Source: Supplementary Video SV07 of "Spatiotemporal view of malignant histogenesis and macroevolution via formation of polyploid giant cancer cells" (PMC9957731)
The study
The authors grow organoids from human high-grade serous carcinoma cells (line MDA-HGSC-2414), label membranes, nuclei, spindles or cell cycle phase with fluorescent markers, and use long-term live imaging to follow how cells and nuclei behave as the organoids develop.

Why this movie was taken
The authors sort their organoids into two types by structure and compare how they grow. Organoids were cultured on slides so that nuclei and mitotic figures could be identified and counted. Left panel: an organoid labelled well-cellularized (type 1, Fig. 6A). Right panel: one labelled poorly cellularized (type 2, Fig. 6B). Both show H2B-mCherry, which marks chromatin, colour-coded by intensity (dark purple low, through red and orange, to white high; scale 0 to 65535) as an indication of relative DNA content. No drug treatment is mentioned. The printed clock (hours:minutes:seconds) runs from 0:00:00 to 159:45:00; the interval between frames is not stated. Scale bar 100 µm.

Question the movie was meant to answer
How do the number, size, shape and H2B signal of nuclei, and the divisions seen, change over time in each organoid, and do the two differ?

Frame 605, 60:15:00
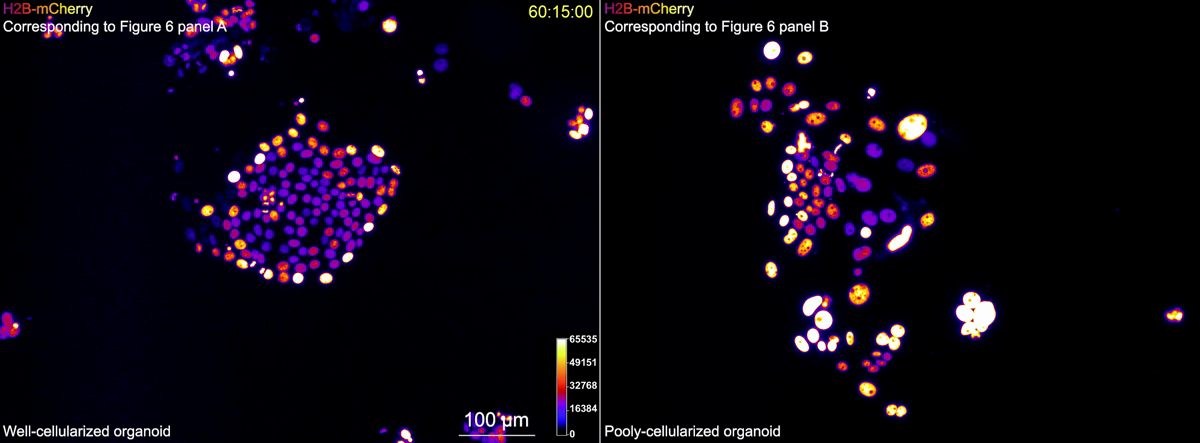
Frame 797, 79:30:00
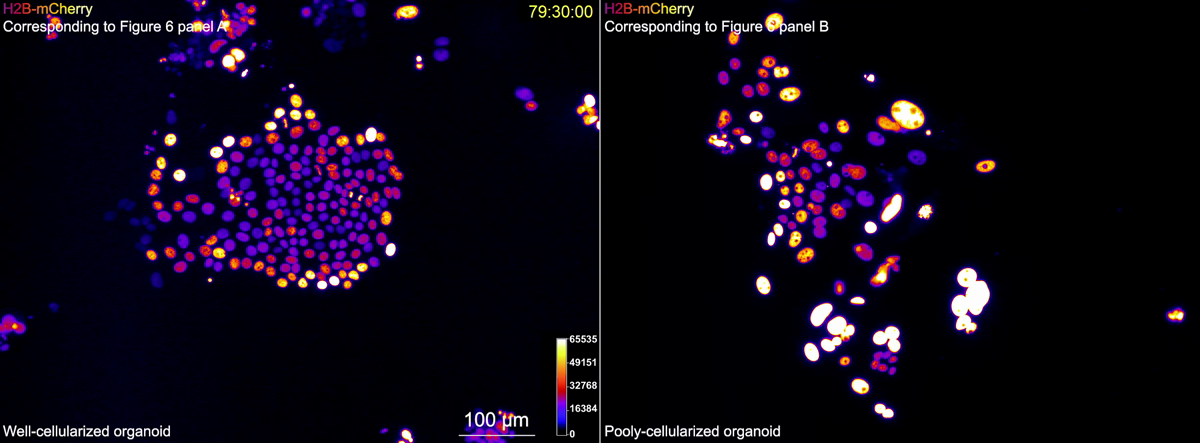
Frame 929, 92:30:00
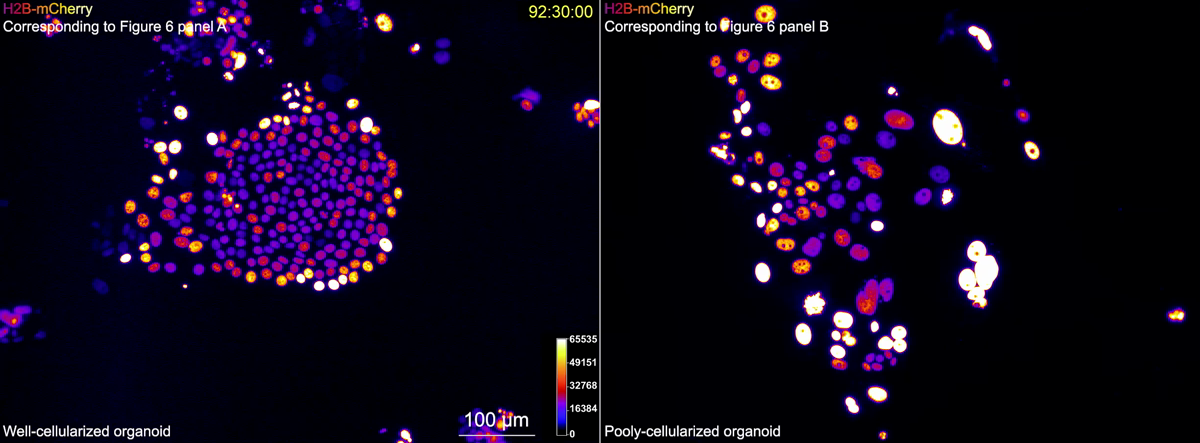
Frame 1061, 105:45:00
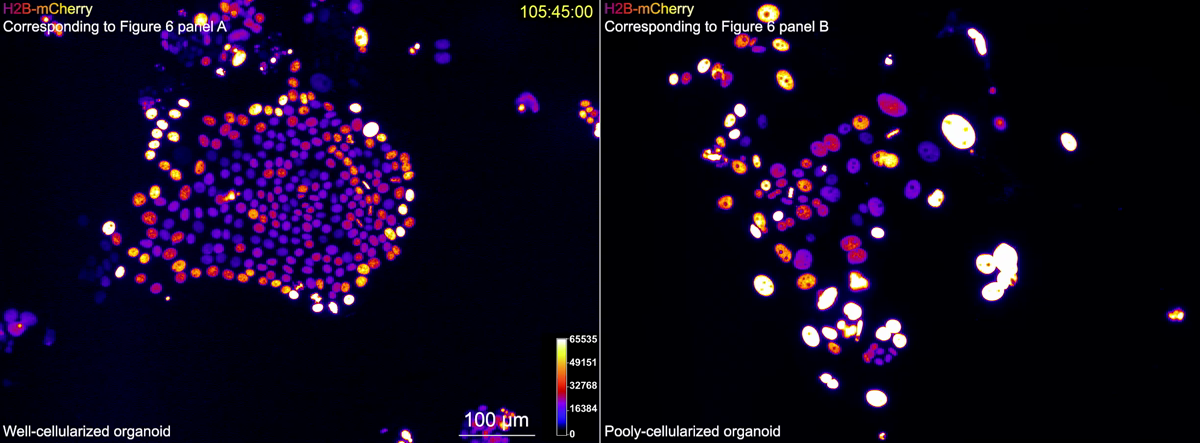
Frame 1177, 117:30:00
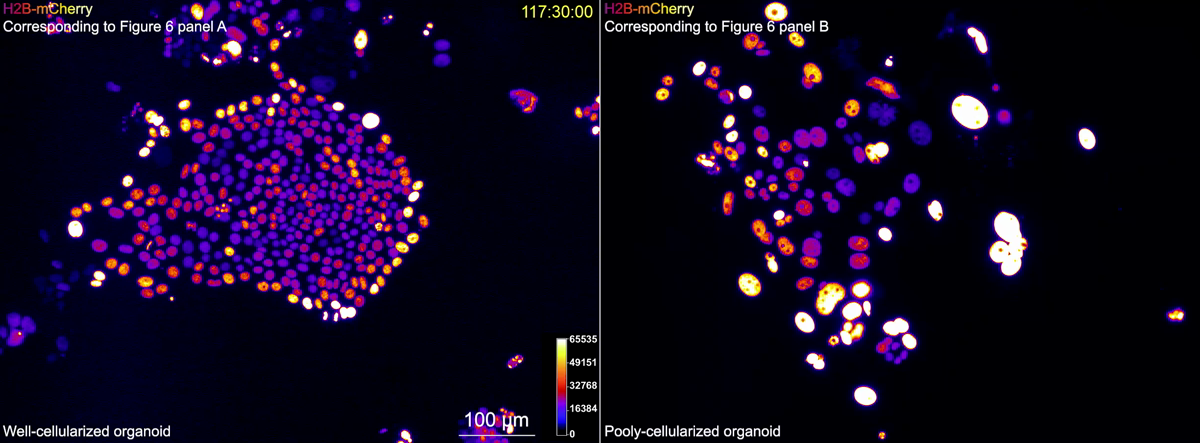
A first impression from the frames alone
A nucleus that looks pyknotic for about 70 h later forms a prometaphase-like rosette and then a textured nucleus. Frames: a small bright nucleus becomes a smooth, round, saturated ball between about 55 and 59 h and keeps that look in every sheet frame to 128 h. By 129.5 to 130.75 h it is a spiky rosette. It stays condensed about ten hours, compacts, and by about 143.5 h is a single larger, dimmer, textured nucleus that persists to the end. Knowledge: small, smooth, very bright H2B bodies are usually scored as dead. Inference: this cell was alive, perhaps dormant or with highly compact or over-labelled chromatin, then entered mitosis and slipped. If so, scoring death from still images would miscount such cells. The long compact phase is not described in the notes.

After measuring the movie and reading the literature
Overexposed nucleus, not dying, later fails to divide
One bright round nucleus that looked dead for about three days was overexposed on the display; it then spent about 12 hours with condensed chromosomes and came out as one larger nucleus, as two other nuclei in the same organoid also did.

The tests that would prove this cell alive and its chromatin normal (death dye, spindle, membrane, cell-cycle reporter, unclipped stack) cannot be run on this movie. What follows rests on shape, size and tracking of one nucleus, with small counts around it.

The sequence is real. Tracked in every third frame, the nucleus moves continuously from about 21 h to the end. It is smooth at 128:30 and a rosette at 129:00. It stays condensed until about 141 h, and by 143:30 is one larger nucleus with nucleolus-like holes. No daughter was seen. Slippage after about 12 h is the natural reading; the spindle is untested.

The dead look is better explained by the display. Before 54 h the nucleus is textured and orange-yellow, and it loses texture as pixels clip (0.02 to 0.70 of its area). It is not small: 14.5-19.5 µm, larger than about 90% of the other organoid's nuclei and near its own organoid's median. Two measurements lean the other way. Area dipped about 9% as clipping began and stayed almost flat for some 40 h. A mild compaction inside that window cannot be excluded.

How much does smooth white mean? Of ten such nuclei in this organoid at frame 700, six could be followed: two formed rosettes, four remained in interphase, none fragmented. In the other organoid, two of two examined closely divided within about an hour. So in these counts the look is no sign of death; nor does it predict mitosis.

The failed division is not unique. A neighbour was condensed from 79:45 to about 96-97 h and a giant nucleus from 88:45 to about 104 h; each left as one nucleus. The neighbour was not white beforehand. A fourth, dim cell that I had counted is withdrawn: its apparent daughter was another cell.

The paper already names and shows this process as restitution multipolar endomitosis (Fig. 3B, Fig. 4B, SV03), and its Fig. 6B counts show long runs of multipolar mitosis in this very organoid. Published slippage under drugs lasts as long and leaves deformed single nuclei. What remains new is small: one average-sized, untreated nucleus with a long condensed phase. The cause, including light stress, is untested, and the wider warning about death scoring was not measured.

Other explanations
1. Truly compact chromatin that recovers (0.05). For: smooth, round, a 9% area dip, flat area. Against: texture before clipping, no sustained shrinkage, not small. The raw stack would decide.
2. Ball and rosette are different cells (under 0.02): rejected by the track.
3. Condensed phase is death, not mitosis (0.04). For: no anaphase. Against: chromosome-arm-like ring, then one nucleus with nucleolus-like holes for at least 16 h.
4. Division with a daughter out of plane (0.06): a single displayed plane; none seen.
5. Dormancy or long G1 before mitosis (0.15, compatible with the main reading). Interphase was at least about 107 h, with no reporter.
6. Light or culture stress lengthening mitosis (0.4 as contributor): untested. Two quick divisions in the other organoid argue only against a uniform effect.

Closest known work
Nearest: PMC9957731 (source, opened). Same cell line and same process. Differs: the published restitution cells are large, multilobed giants. Left as new: only that the same outcome occurs here in an average-sized nucleus after about 12 h condensed, in one tracked case.
PMC13672370 (opened, passages): mCherry-H2B cells leaving mitosis by slippage form one deformed nucleus. Here solidity goes from about 0.95 before to 0.83-0.92 after. Differs: induced, or megakaryocytes.
PMC3006339 (opened, passages): average arrest of 12.4-30.4 h before slippage under a kinesin-5 inhibitor with death blocked. Same duration range; differs: drug.
PMC9960874 and PMC13325660: abstract openings only, leads not tests.
No direct match was found for bright or compact-looking nuclei misread as dead and later dividing. Two searches do not establish absence.

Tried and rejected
Cell swap: rejected by tracking. Sustained shrinkage: not found. Integrated H2B as DNA content: not usable, clipped. Automatic backward track before frame 214: jumped, discarded. The inferno colour map did not fit; ImageJ Fire fits with a median residual of 11.8 colour units, so intensities are approximate. Withdrawn: a small dim neighbour that I first described as dividing after about 16 h. Close frames show a second dim nucleus condensing beside it at frame 1381, so the two bodies are not its daughters and its fate is unresolved. The census in the other organoid (4 nuclei) was not scored because crowding made the tracks swap.

